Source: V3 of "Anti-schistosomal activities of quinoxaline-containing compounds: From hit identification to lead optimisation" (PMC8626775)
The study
The authors make a series of small molecules built on a quinoxaline core and test them in culture on several life stages and species of the parasitic blood fluke Schistosoma.

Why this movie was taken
It belongs to the tests on adult worms of species other than S. mansoni. The file has no descriptive caption; from file order it is probably S. haematobium (Egyptian isolate, from hamsters), but it could be the matching S. japonicum video (Philippine isolate, from mice). About five males were placed in each well, occasionally with one or two females, at 37 °C in Basch medium with serum. Three fields side by side, labelled in blue: left, DMSO (solvent control); middle, compound 31 at 100 nM; right, compound 33 at 100 nM. Greyscale transmitted-light images of unstained worms; no fluorescent marker. Wells were examined at 5, 24, 48 and 72 h; which time is shown, the frame interval and the scale are not given. Many of the file's frames are repeats.

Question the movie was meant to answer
How do the posture, appearance and movement of the worms compare between the three wells?

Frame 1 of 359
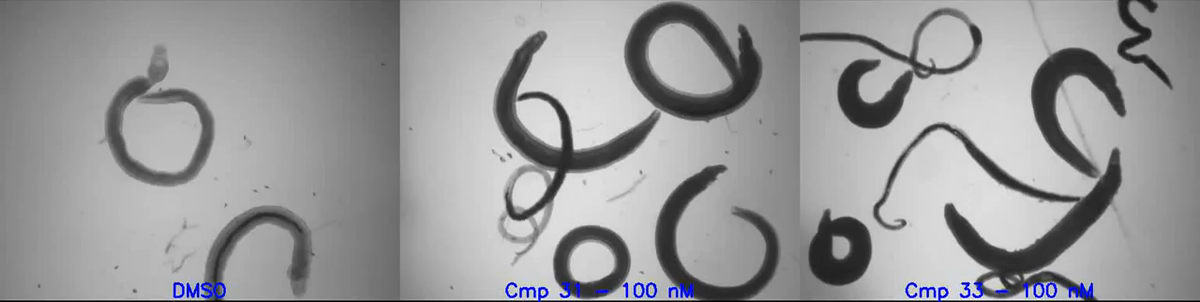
These are adult schistosomes, blood flukes that live in host veins, where they hold on with an oral and a ventral sucker. A syncytial tegument covers circular and longitudinal muscle; nerves coordinate the two layers, so the worm lengthens, shortens and bends. The stout male folds its flanks into a gynaecophoric canal that holds the threadlike female, and a blind gut digests blood to dark haemozoin. The experiment asks whether 100 nM of either quinoxaline disturbs this neuromuscular and tegumental control, compared with solvent.

In DMSO, the two worms, probably males, lie in smooth, open bends with slender, translucent bodies. One stretches out a pale end, probably the head with its suckers; the dark line inside the other is probably pigmented gut, though a female held in the canal could look similar. With compound 31, stout males lie as arcs and closed rings beside a thin worm, probably female. With compound 33, several males look denser and more tightly curled, one nearly a closed ring, while thin worms, probably females, lie outside any male and one is sharply kinked.

Denser, shorter bodies would fit sustained muscle contraction, but differences in worm size, magnification or lighting could contribute. One frame cannot show whether any worm is moving or paralysed.

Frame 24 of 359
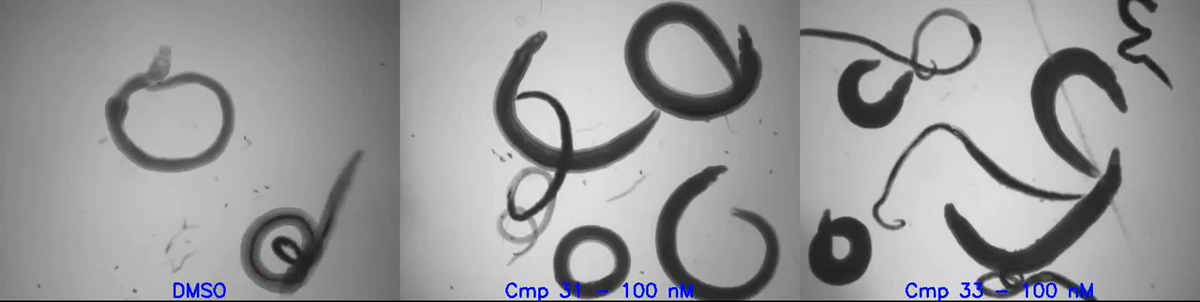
The solvent-control worms are using both muscle layers freely. The upper worm keeps its pale head end nearly fixed, perhaps held by a sucker, while its neck stretches, its tail pulls away from the head and then swings back to close the ring. Circular muscle probably lengthens the neck, while uneven longitudinal contraction bends the body. The lower worm tightens slowly at first, then coils quickly and throws a body end outward. A dark, thin loop now sits inside its coil. This could be a female bulging out of the gynaecophoric canal, which would make the dark line noted earlier a paired female rather than gut, but a folded tail is also possible.

Males with compound 31 hold their arcs and rings. With compound 33, one arched male is not fully paralysed: it curls its tapered end inward over successive views, then springs it outward in one, while the rest of its body stays arched. A thin worm beside a tightly curled male lifts by less than its own width. All three wells refresh together, so the treated clips are live. Whole-body bending looks lost, but weak local contraction remains; no target is identified.

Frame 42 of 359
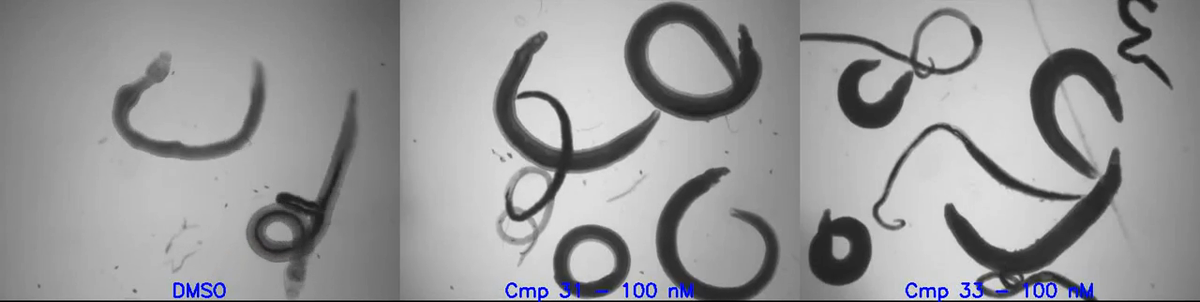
The paired worm in solvent now supports the female interpretation. The male swings its free, tapered end toward its neighbour, holds it there briefly, then swings it back upright while the rest of its body stays coiled. Meanwhile the dark double strand shifts from within the coil to project beside it. Both ends of the male now appear visible, so a folded male tail is unlikely; this is most probably a slack loop of female bulging from the gynaecophoric canal, with the dark line inside him being the rest of her body.

The upper worm tucks its tail inside its ring, then opens into a horseshoe while its head end stays nearly in place. Longitudinal muscle along the inner curve probably relaxes as the opposite side shortens, so this worm's curl is reversible.

Males with either compound keep their curved postures, but the arched male in compound 33 again curls its tapered end slowly inward. This repeats the stroke seen before, so longitudinal muscle there can probably still shorten. The thin worm near the curled male sinks back to its starting level. The contrast fits lost locomotion with weak local contraction left, not complete stillness.

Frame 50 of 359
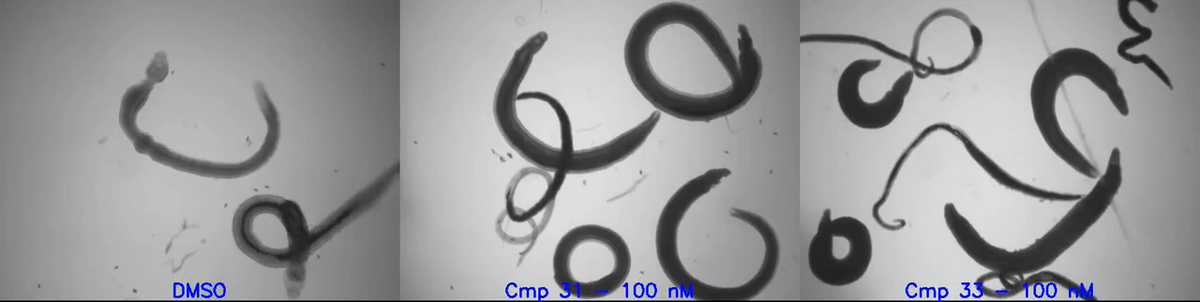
The solvent-control pair shows that a male can reshape his body while still holding a female. His coil opens wider, probably as longitudinal muscle on its inner side relaxes, and his free end swings down and away from the neighbouring worm. The female's slack loop, which had projected beside him, now lies folded against the coil. His bending probably drags it there, though her own muscles could contribute.

The upper worm draws its tail end inward and shifts its body while the head moves little. Its neck is now sharply narrowed behind the head, and a small swelling stands out further back, consistent with uneven circular and longitudinal contraction along the body. These postures appear in one step because each view is held for several frames, so their speed cannot be judged.

Males with compound 31 keep their arcs and rings. With compound 33, the arched male's tapered end springs back outward by about half its width in a single view, completing a second cycle of slow curl and quick recoil. Locomotion looks suppressed, but a repeated local contraction persists in this male.

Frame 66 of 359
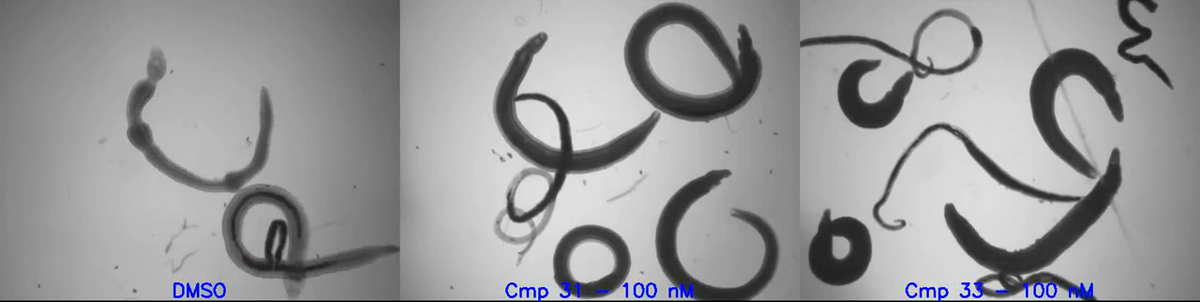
The paired male in solvent is still bending freely without losing his female. His coil widens and his free end swings down until it lies almost flat, then lifts slightly, probably as longitudinal muscle along the coil's inner side relaxes. The female's slack loop returns to the coil's interior. Both its strands run into the dark line inside him, and that line stops short along the coil while his body continues beyond it. This strengthens the reading of one female partly held in the canal, rather than his gut.

The upper worm straightens its tail upward and forms a second, sharply bounded swelling where the tail bends, beside a thinned stretch of body. Local longitudinal shortening next to circular squeezing would produce this. The swelling behind the neck persists, so a single wave travelling down the body is not shown.

Males with either compound keep the same overall curves, extending the contrast with solvent. In compound 33, the arched male curls its tapered end inward once more, and the thin worm near the curled male sinks slightly further toward him. Both movements are small beside the solvent worms' bends.

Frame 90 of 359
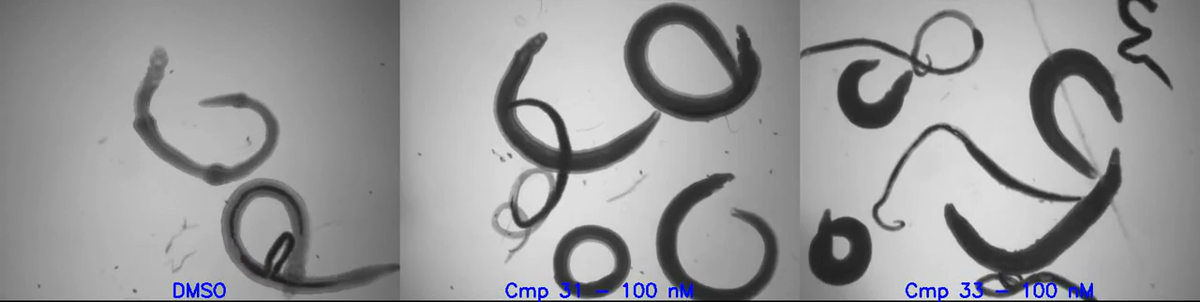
The upper worm in solvent now lengthens its rear and curls it toward its head. The tail sweeps inward over two views, then straightens slightly before its tip, where a third small swelling appears. The stretch behind the mid-body swelling becomes clearly longer, probably because circular muscle squeezes it while its longitudinal muscle relaxes. The sharp narrowing behind the head fills out, so that constriction was reversible. The mid-body swelling persists, apparently somewhat nearer the neck swelling; it may be creeping forward, or the body between them may be shortening.

The paired male elongates his coil and swings his free end out of view, then brings it back nearly flat. The female's loop tilts with his bend but stays partly held, so she is probably being carried passively.

With compound 31, the thin worm slightly rearranges its loops, and the thicker end of the open-ring male sags a little inward. With compound 33, a thin worm swings toward the curled male beside it by about its own width, and the arched male's tapered end springs outward and curls in again. Small movements therefore survive in both wells.

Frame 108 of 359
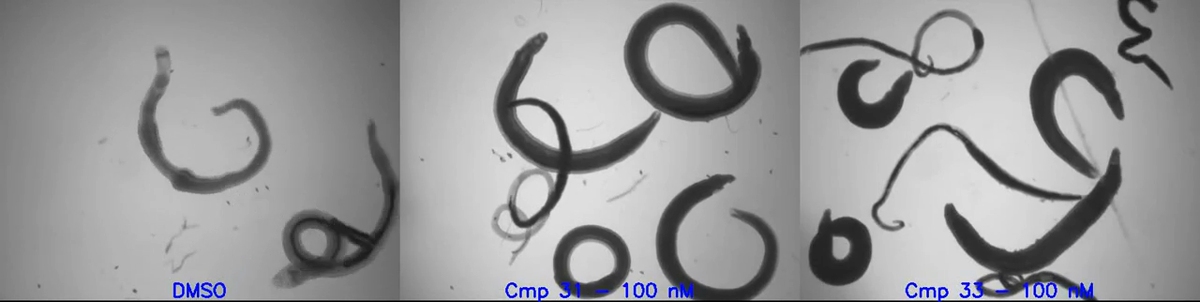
The paired male in solvent now tightens his body sharply while keeping hold of his female. He first raises his free, tapered end as his coil shifts. By the next view the coil has shrunk to a small ring farther from his neighbour, and the free end stands upright. Stronger longitudinal contraction along the coil's inner side probably drives this, although the gap between views hides its true speed. A pale, blunt end, perhaps his head with its suckers, now emerges beside the ring. The female's slack loop is drawn from inside the coil to span the gap between ring and raised end, so she is still probably carried passively.

The upper worm straightens its tail, losing the small swelling near the tip, then hooks it inward again. That swelling was therefore a transient local contraction, whereas the mid-body one persists.

Males with either compound hold their main curves, and the thin worm in compound 31 shifts barely, if at all. With compound 33, the arched male again springs its tapered end outward, then starts to curl it in, and the swinging thin worm begins to move back away from the curled male. The contrast in whole-body bending continues.

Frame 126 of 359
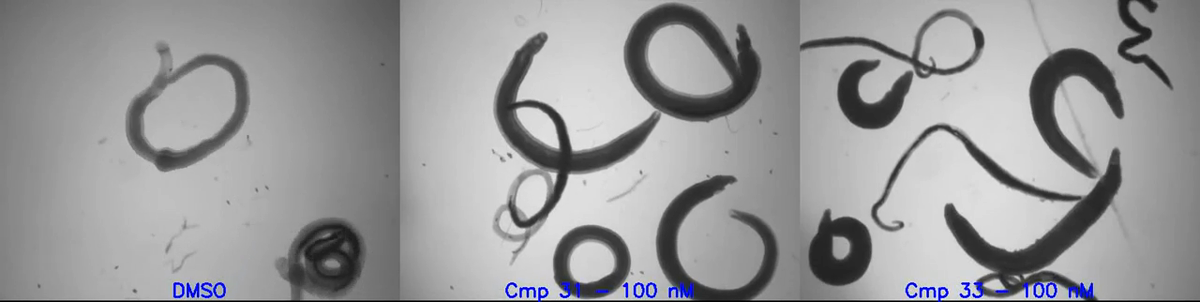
The paired male in solvent winds his whole body into a compact ball around his female. His upright free end leans inward, swings down to lie flat, pointing away from his ring, and is then drawn in, so he ends as a thick-walled bundle with the pale blunt end still at its edge. Longitudinal contraction along one side, passing from the coil into the free end, probably drives this. The female's slack loop no longer spans a gap but lies folded inside the bundle. He has probably gathered her up with him, though she could also be shortening.

The upper worm curls its tail steadily inward until the tip reaches the body just behind its head and closes the ring, while the head stays almost in place, again consistent with a sucker hold. The tail's terminal hook smooths into a longer arc, and the mid-body swelling persists.

Males with either compound keep their overall postures. In compound 33, the arched male's tapered end recoils outward and curls in again, so this cycle is recurring at a fairly regular pace. The thin worm beside the curled male continues to lift away from him, a reversal that steady drift would not give.

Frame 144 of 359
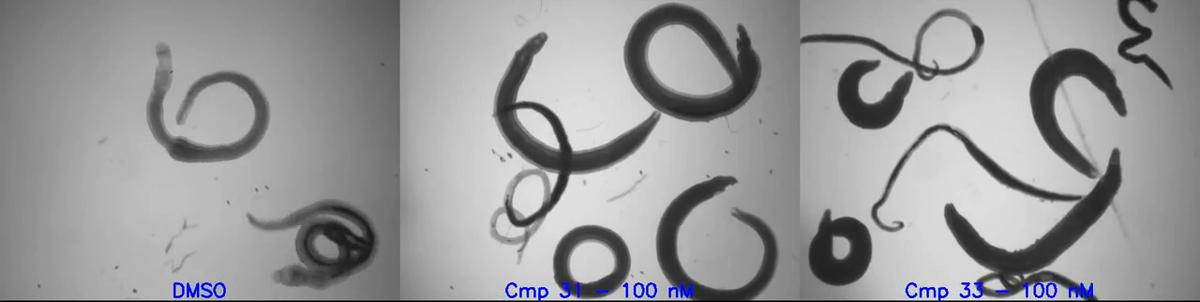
The paired male in solvent now reverses his tight winding, so the ball was an ordinary posture and not a lasting contracture. His coil loosens gradually, then his tapered free end emerges at its edge and sweeps up and over the coil, pointing toward his neighbour. Longitudinal muscle on the inner side probably relaxes while circular muscle helps extend this end. The female's slack loop stays bundled inside the coil, so unwinding has not released her.

The upper worm first presses its thinned tail tip against, or slides it under, its neck. The tip then slips free and curls inward, turning the closed ring into an open spiral. The head stays in place while the neck straightens, again consistent with a sucker hold. The mid-body swelling persists but blends more smoothly into the body behind it.

With compound 31, the thin worm's dark free end creeps to the male's outer flank, and the thicker end of the open-ring male has now sagged inward by about half his width. With compound 33, the swinging thin worm returns close to its first position, completing a slow sweep there and back, while the arched male's end keeps cycling. Weak muscle activity is likelier than drift, because these movements reverse.

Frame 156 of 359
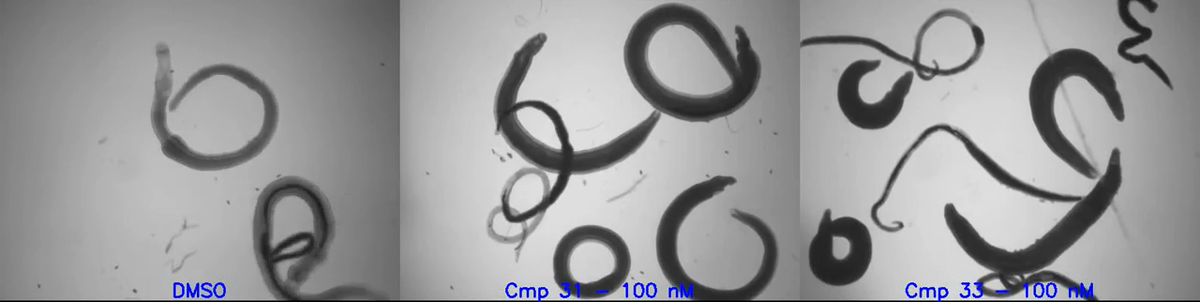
The paired male in solvent carries his unwinding further, from a loosened coil to a tall open arch. His free end first swings from over the coil to upright beside it. It then sweeps down and out past the edge of view, as inner-side longitudinal muscle probably relaxes and circular muscle lengthens him. The female's bundled loop opens into a clear hairpin across the arch. Both its strands enter one limb of the male, and the dark line continues around the arch toward his pale blunt end, so she is still partly held in the canal. The stepwise changes do not give true speed.

The upper worm straightens its tail until the tip meets the body behind its neck, then lifts it away and widens its ring. The head stays in place and the mid-body swelling persists.

With compound 31, the thin worm slides its free end out across the male's flank and begins to bend it down, which looks like weak muscular movement. With compound 33, the arched male curls its tapered end inward again and the thin worm starts a second swing toward the curled male. Other treated males hold their curves.

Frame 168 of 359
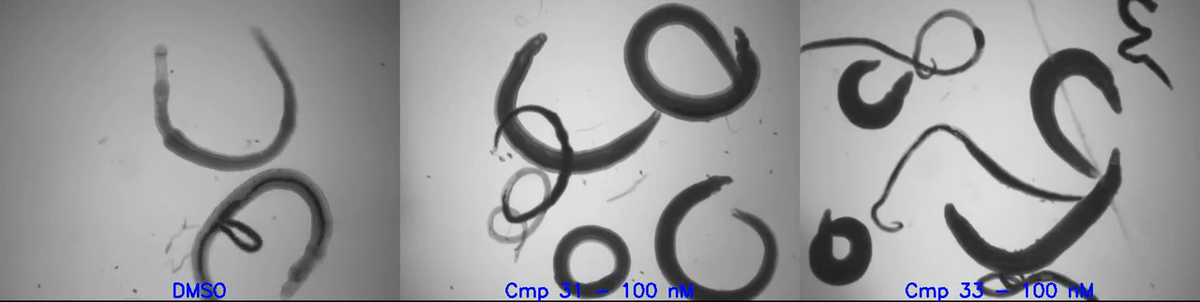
The upper solvent worm now swings from a ring into a broad U. Its tail first bends inward toward the neck, then by the next view has swept outward and points away from the body, tapering to a thin tip. Relaxation along the inner curve with longitudinal shortening on the outer side probably drives this, and the head again stays in place.

The paired male broadens his arch and shifts it toward his neighbour, bringing his far limb into view. The female's hairpin swings with the limb it emerges from but keeps roughly the same length, which again favours passive carriage. The dark line now runs along the male in both directions from the hairpin's base, so her slack mid-body probably bulges out while the parts on either side stay in the canal.

With compound 31, the thin worm hooks its free end down beside the male's flank, and its outline becomes uneven behind the hook. This is clear local bending, probably from its own longitudinal and circular muscle. With compound 33, the arched male's tapered end springs outward again and the thin worm swings further toward the curled male. Most treated males still hold their curves.

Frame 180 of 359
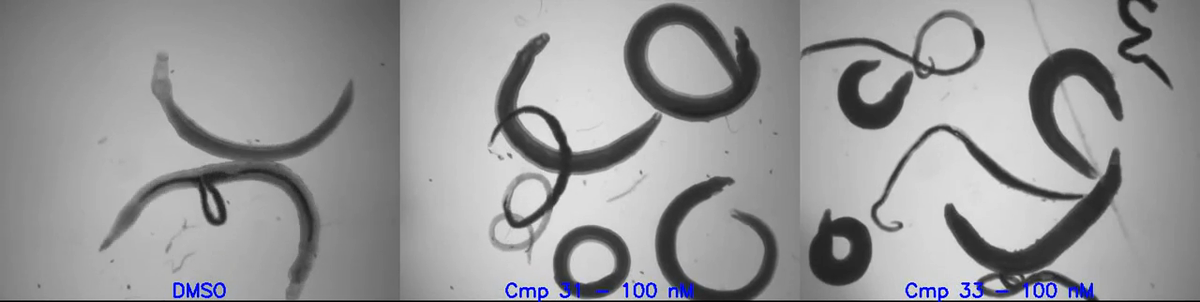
Both solvent worms uncurl together, showing that their body wall can relax and lengthen as readily as it coils. The upper worm swings its tail outward, turning the U into a shallow arc. Its neck, first long and narrow, then draws up into a short, thicker segment, probably as its longitudinal muscle contracts. The mid-body shoulder that had persisted flattens, so it too was a reversible local contraction.

The paired male sweeps his free limb out and upward until its tapered end comes into view, pointing away from the coil. His bend broadens until his back touches or overlaps his neighbour. The female's hairpin swings with him at much the same length, again favouring passive carriage. Her dark line fades before his tapered tip, so one end of her probably lies within that limb.

With compound 31, the thin worm keeps its free end hooked but begins to swing it outward. With compound 33, the arched male curls its tapered end inward once more and the thin worm continues toward the curled male. These movements involve one body end, whereas the solvent worms bend along their whole length.

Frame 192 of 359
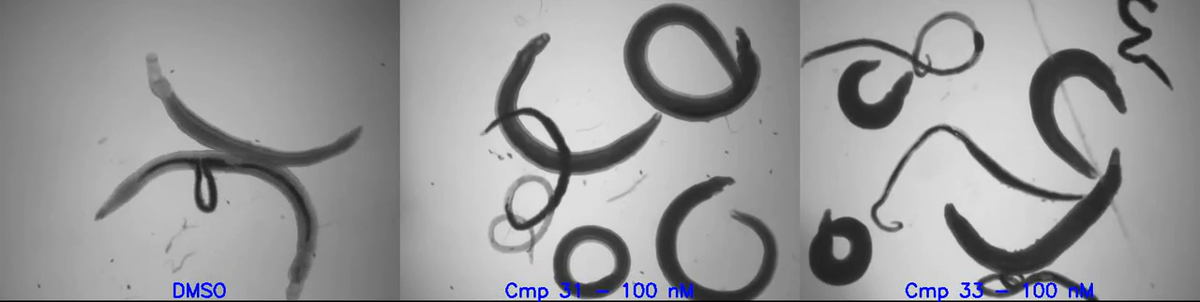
The upper solvent worm keeps straightening while anchored near its head, so the shallow arc it had reached was not a resting endpoint. Its tail swings down and outward, then shifts again as the body becomes straighter and leans onto its neighbour. Longitudinal muscle along the inner curve probably relaxes further while circular muscle helps extend the body. The head end tilts only slightly.

The paired male first separates slightly from this worm, then lies against or under it again. His tapered limb becomes slimmer and reaches farther, consistent with circular squeezing. The female's hairpin swings from oblique to nearly perpendicular to his body without clearly changing length, again favouring passive carriage in the canal.

With compound 31, the thin worm's hooked free end straightens outward past the male's flank. A particle in this well drifts steadily one way throughout, so the reversal favours muscle activity over fluid current. With compound 33, the thin worm swings by about its own width toward the curled male, and the arched male's tapered end springs outward again. Other treated males hold their curves.

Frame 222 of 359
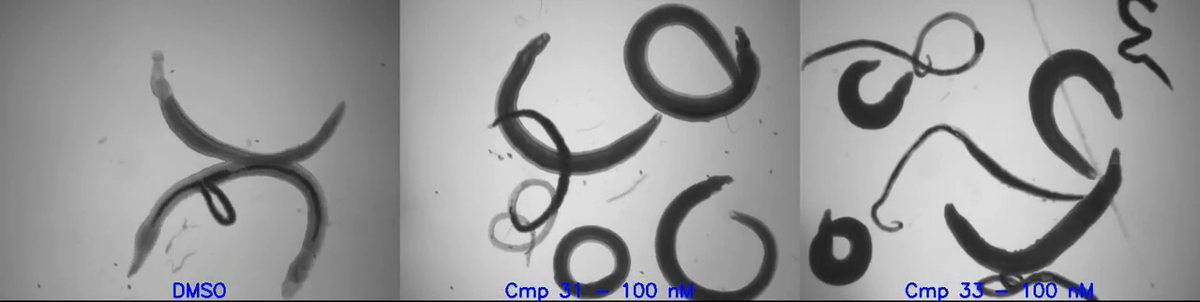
Both solvent worms now bend back from their straightened postures, so extension was also a passing state. The upper worm briefly parts from its neighbour, regains contact, then swings its tail up in steps, probably as longitudinal muscle shortens on the inner side of the bend. Its head only tilts and its pale neck narrows.

The paired male curls his tapered limb steadily downward and deepens his arch. Just beyond where the female's dark line fades, a spindle-shaped swelling forms and sharpens above a narrowed tip. Local longitudinal shortening beside circular squeezing probably produces it. It stays about the same distance from the base of the female's hairpin as the limb swings, so this looks like a held local contraction and not a travelling wave. Her hairpin tilts with him at similar length, again favouring passive carriage.

With compound 31, the thin worm draws its straightened free end partly back toward the male's flank, reversing its outward reach. With compound 33, the arched male repeats its cycle of slow inward curl and quick outward recoil, while the swinging thin worm nearly stops close to the curled male. Other treated males hold their curves.

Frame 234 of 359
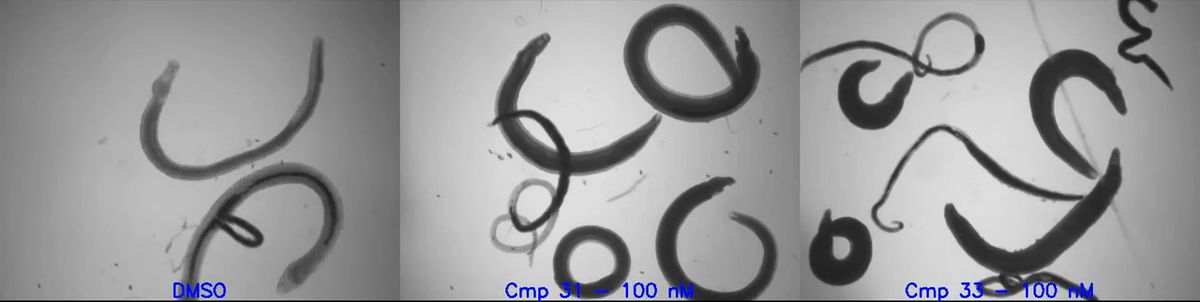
Both solvent worms keep curling and now part, each bending about an end that stays nearly in place. The upper worm deepens its bend and swings its tail upright, then pulls clear of its neighbour as a U, its rear slimmer and reaching farther. Longitudinal shortening along the inner curve probably bends it, while circular squeezing thins the rear. Its head only tilts, again consistent with a sucker hold, and a small swelling reappears in the pale neck.

The paired male steepens his arch, swinging his tapered limb down until its swollen tip leaves view, while his pale blunt end hardly moves and may also be gripping. The female's hairpin turns with the limb at similar length, and her line still runs through the canal on both sides of its base, so passive carriage remains likely.

With compound 31, males and the thin worm show no clear movement. With compound 33, the thin worms are nearly still, but the arched male curls its tapered end in and springs it out again, so its local contraction continues.

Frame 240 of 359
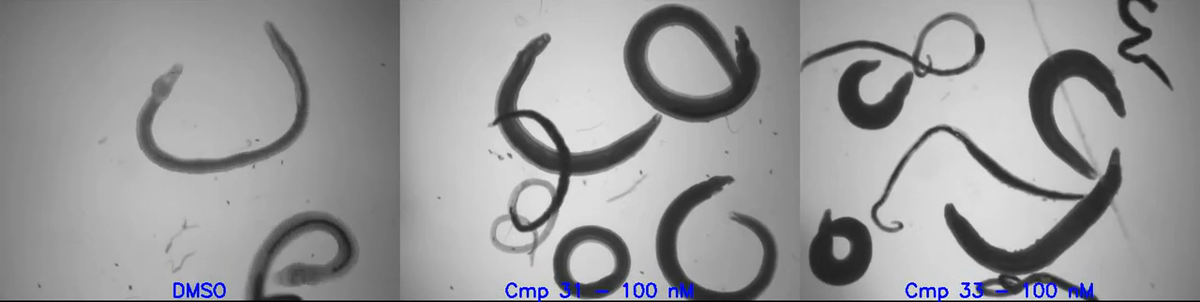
Both solvent worms deepen their curls, apparently pivoting about their head ends. The change falls between two successive views, so the true speed is unknown.

The paired male draws his arch away from his neighbour and toward his pale blunt end. That end turns sideways but stays nearly in place, while the body beside it bends into a tight hook. Longitudinal shortening along the inner curve probably pulls the body toward a sucker-held head, though the hold itself is not visible. The female's dark line follows the new bend and still fades short of this end. Her hairpin swings almost out of view with the male's body, so she still seems to be carried passively.

The upper worm bends its rear inward, bringing its tail toward the head, which only tilts. The neck swelling persists.

Males and thin worms with either compound hold their postures, apart from the arched male in compound 33, whose tapered end starts another small inward curl.

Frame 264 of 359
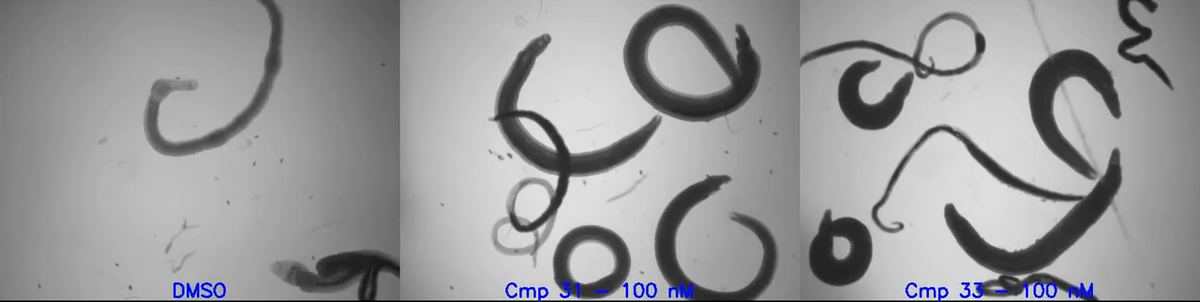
The upper solvent worm reverses its bend within this interval, showing how readily contraction can switch between its two sides. Its tail first leans outward, then hooks inward and curls down toward its neck, before swinging up and out of view. Longitudinal muscle probably shortens along the inner curve, then relaxes as the outer side contracts. A mid-body swelling returns and a second appears toward the tail, so these local contractions come and go. The tip of its head turns sideways about the neck swelling, which stays nearly in place.

The paired male closes his arch into a small ring beside his pale blunt end, then flattens it into a dense fold. That end barely shifts, again consistent with a sucker hold. Dark strands, probably the female's loop, emerge by the fold, so she appears to remain with him.

Males with compound 31 hold their curves, though the thicker end of the open-ring male lifts a little and settles again. With compound 33, the arched male's tapered end recoils outward and curls in again, and the swinging thin worm lifts slightly away from the curled male. Both reversals point to weak residual contraction.

